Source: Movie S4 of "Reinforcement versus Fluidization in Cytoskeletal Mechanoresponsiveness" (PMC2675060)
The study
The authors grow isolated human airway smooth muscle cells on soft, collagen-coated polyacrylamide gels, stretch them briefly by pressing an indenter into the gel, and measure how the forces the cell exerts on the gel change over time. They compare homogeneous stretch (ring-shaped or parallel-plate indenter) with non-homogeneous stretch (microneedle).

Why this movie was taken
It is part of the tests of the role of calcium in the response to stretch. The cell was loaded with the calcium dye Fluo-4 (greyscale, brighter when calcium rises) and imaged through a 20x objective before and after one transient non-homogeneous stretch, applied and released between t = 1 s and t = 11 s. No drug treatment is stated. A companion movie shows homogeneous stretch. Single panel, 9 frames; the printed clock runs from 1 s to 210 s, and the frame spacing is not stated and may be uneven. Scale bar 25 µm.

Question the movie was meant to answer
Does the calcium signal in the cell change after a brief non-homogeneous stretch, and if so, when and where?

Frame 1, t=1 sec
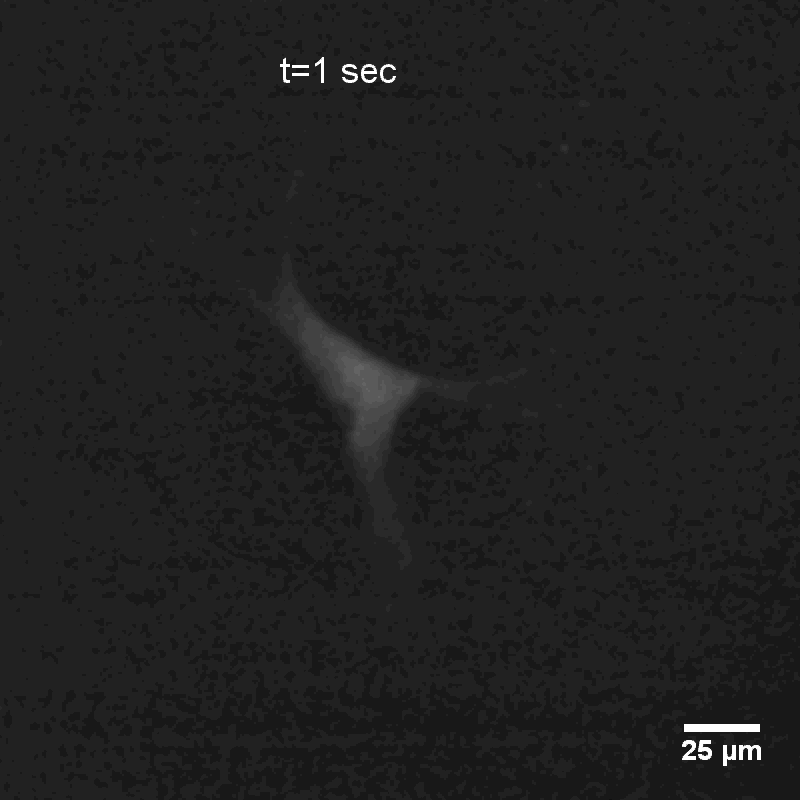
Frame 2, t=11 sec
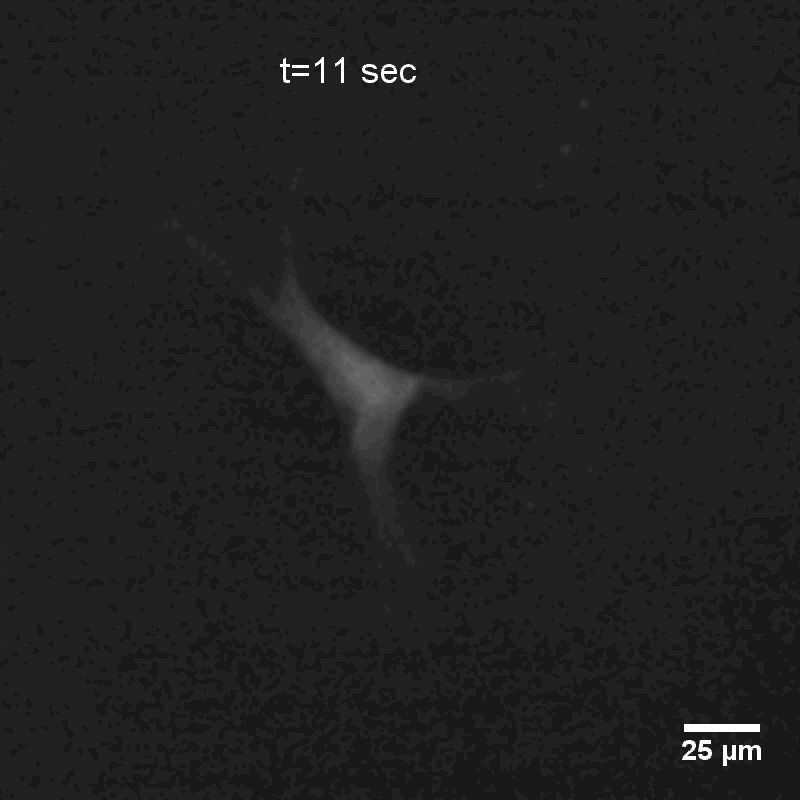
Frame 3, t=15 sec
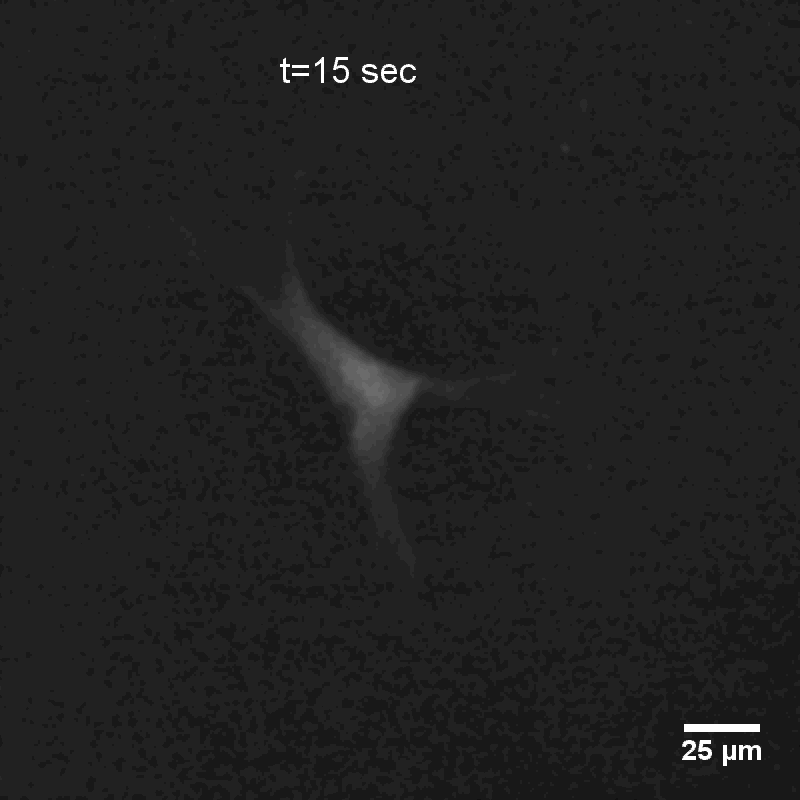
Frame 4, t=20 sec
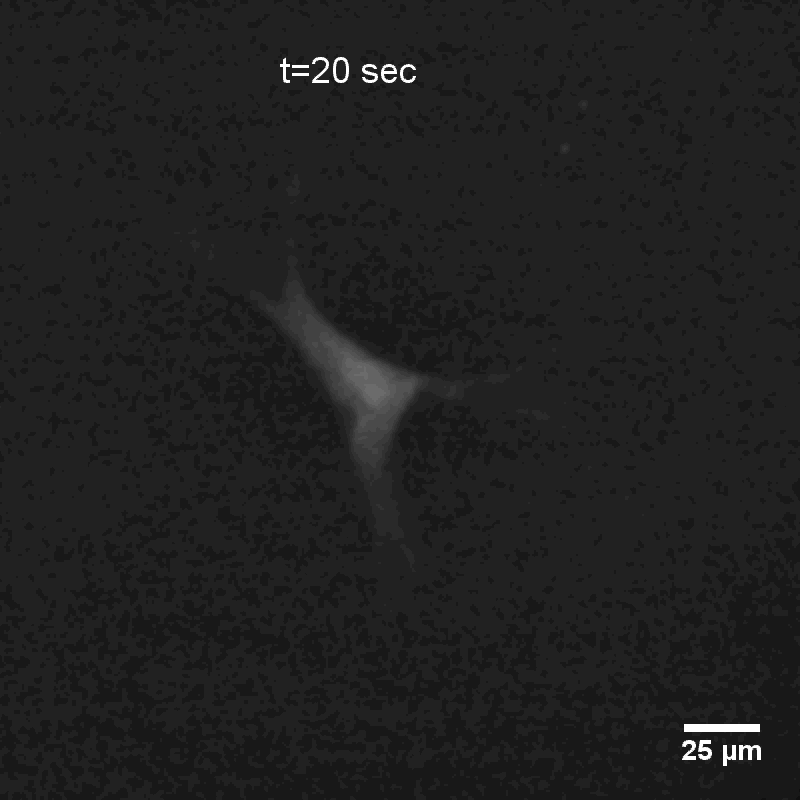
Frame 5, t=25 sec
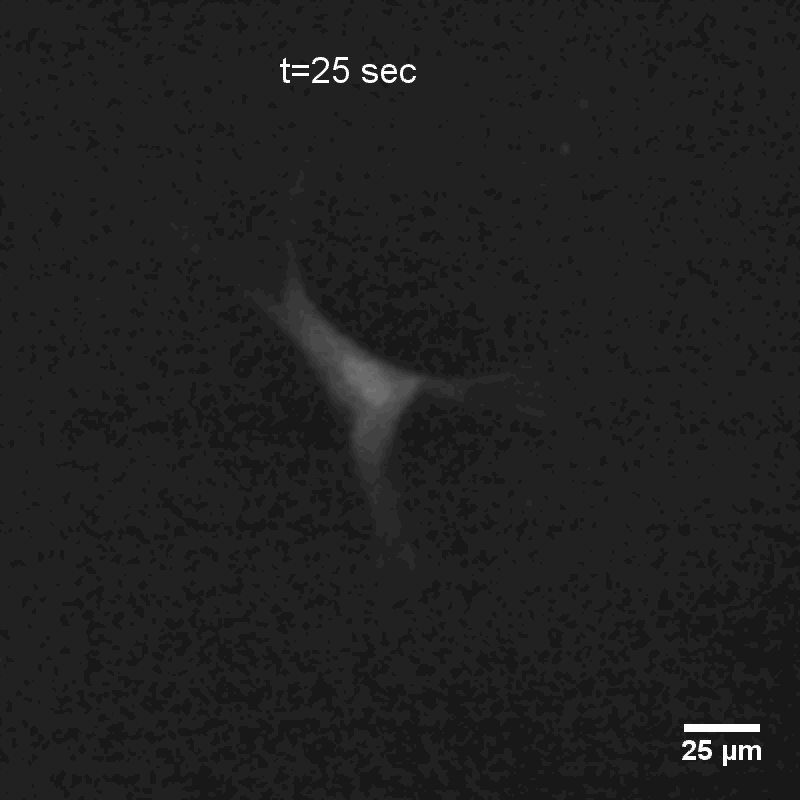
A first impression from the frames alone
Fluo-4 climbs almost as a straight ramp for about 50 s after the strain has ended, then reverses. Seen: relative to 1 s, the central signal measured in the notes is about +12% (11 s), +18% (15 and 20 s), +24% (25 s), +31% (35 s), +50% (60 s), +18% (110 s). From 20 s onward the gain is close to constant, about 0.7-1.2% of baseline per second, with no sampled sign of levelling off by 60 s. Established: a regenerative IP3- or ryanodine-receptor release is usually fast, and a step increase in leak opposed by pumps should normally bend toward a plateau. Inference: a nearly linear ramp suggests a source that stays open or keeps growing after the needle is withdrawn (slow messenger build-up, progressive store leak, store-operated entry) and then switches off, or pumps that engage late. The mechanical stimulus is brief, so something in the cell must carry its memory for about a minute. The main weakness is one cell, one baseline frame and sparse sampling.

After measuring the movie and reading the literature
Calcium keeps rising after a brief stretch ends
In the one airway muscle cell filmed, a calcium dye brightened during a brief needle stretch, was still brighter at the 60-second frame and was back near its starting level at 210 seconds, but nine uneven frames do not show a straight ramp and the paper's average of eight such cells shows no such peak.

An airway smooth muscle cell was stretched by a microneedle pressed into its gel and released between the 1 s and 11 s frames. Does its calcium climb afterwards in a straight line?

What goes against the finding comes first. Across eight non-uniformly stretched cells the paper's Fig S6 is flat, 1.023 at release and 1.014 at 60 s; divided by the unstretched control it creeps upward to 210 s but has no peak. A later gel-vibration study saw no calcium response to manual stretch. And the straight line fails: slopes between frames run from 0.07 to 1.58 % per second with pixel errors of 0.04-0.20, and a line had the lowest error in 0 of 200 resamples.

What survives is one cell, 1 of 1. Its central signal rises 12% by 11 s, 18-19% at 15-20 s, 25% at 25 s, 31% at 35 s and 51% at 60 s, then drops to 18% at 110 s and -6% at 210 s. The rise is cell-wide: 60 of 60 blocks are brighter at 60 s than at release. Focus, drift, saturation and coarse grey levels do not explain it. A lamp or display change is unlikely but not excluded, because the speck used as control is too noisy.

The best description is a step during the stretch and a slower climb after it. With no samples from 35 to 60 s or 60 to 110 s, neither the peak nor a sudden switch-off can be placed. A saturating leak fits no worse than a line, so a source that carries a memory of the stretch is not required.

The other calcium movie, one homogeneously stretched cell, shows the same sequence, although its focus shifts. Fig S6 plots the post-release climb for uniform stretch, peaking at 35 s. The text discusses only that fluidization is not calcium-driven.

This cell's raw 19% exceeds what any of eight cells could show if Fig S6 bars are standard errors. Contrast scaling could explain size but not shape; an unusual responder or spontaneous activity could explain both.

Untested: that stretch caused the rise, and where calcium came from. No drug was combined with imaging. Two-phase rises after mechanosensitive channel activation are known.

Verdict: a probable two-part calcium rise in one cell, a new case of a known kind; the linear ramp and its interpretation are not supported.

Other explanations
1) Spontaneous activity, or several pulses sampled sparsely: about 25-30%. For: one pre-stretch frame, gaps of 10-100 s, the n=8 mean lacks this course. Against: no sampled fall up to 60 s, onset in the stretch window, Movie S3 alike (1 cell).
2) Per-frame lamp, exposure or display change: about 8%. Against: flat background and speck not following; but background is mostly offset and the speck is noisy.
3) Focus change: about 5%. Against: widened masks and sharpness. In Movie S3 the bead peak falls from 125 to 74 by 60 s, so the supporting movie is itself less secure.
4) Contrast stretching inflates the percentages: likely. Movie S3 reads +176% against a uniform mean of +12%. It does not change the order of frames if scaling is the same in all.
5) Leak against pumps with slow relaxation (tau about 88 s): fits no worse than a line and needs no minute-long memory.
6) Exchanged movies or labels: no evidence beyond S4 resembling the uniform curve; cannot be tested.

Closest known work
Nearest, PMC2675060 (opened; the source): Fig S6 uniform mean has the same early rise, post-release climb and decay. Differs: stretch type, peak at 35 s. Left as new: one non-homogeneously stretched cell whose rise is not seen in its group mean.
PMC3203865 (opened): local vibration of a gel by a probe gives cell-wide calcium rises in 80% of control endothelial samples, reduced by EGTA, gadolinium, streptomycin, thapsigargin, U73122. Same: gel deformation, cell-wide response. Differs: cell type, fast repeated stimulus; it reports no calcium response to manual stretch of the same size (data not shown), which goes against a response here. I did not see its time-course plots.
PMC8998223 (opened, passages): Piezo1 agonist gives a fast then a delayed component, with store-operated entry contributing; agonist rather than stretch, second phase minutes later.
PMC4337650 (opened, passages): laser-tweezer force evokes calcium oscillations in mesenchymal stem cells; supports the sparse-pulse rival.
PMC2917357 (opened, no calcium match) and PMC9162487 (opened, passages; ERK, no calcium trace seen).
Eight searches gave no linear ramp after a single needle stretch in their titles and openings; this covers open papers only.

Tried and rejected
Rejected as cause: focus, drift and saturation, coarse grey levels. Straight line: lowest error in 0 of 200 resamples. Two plateaus (step, then separate 60 s pulse): rms 5.4, worse, though an unsampled pulse cannot be excluded. Static speck as lamp control: too noisy to decide. Edge-width profiles were too noisy to use as a focus test. First Movie S3 mask spread into background; its whole-cell values were discarded and redone. Movie S2 has no calcium channel. Control-correcting the group mean did not produce a peak.

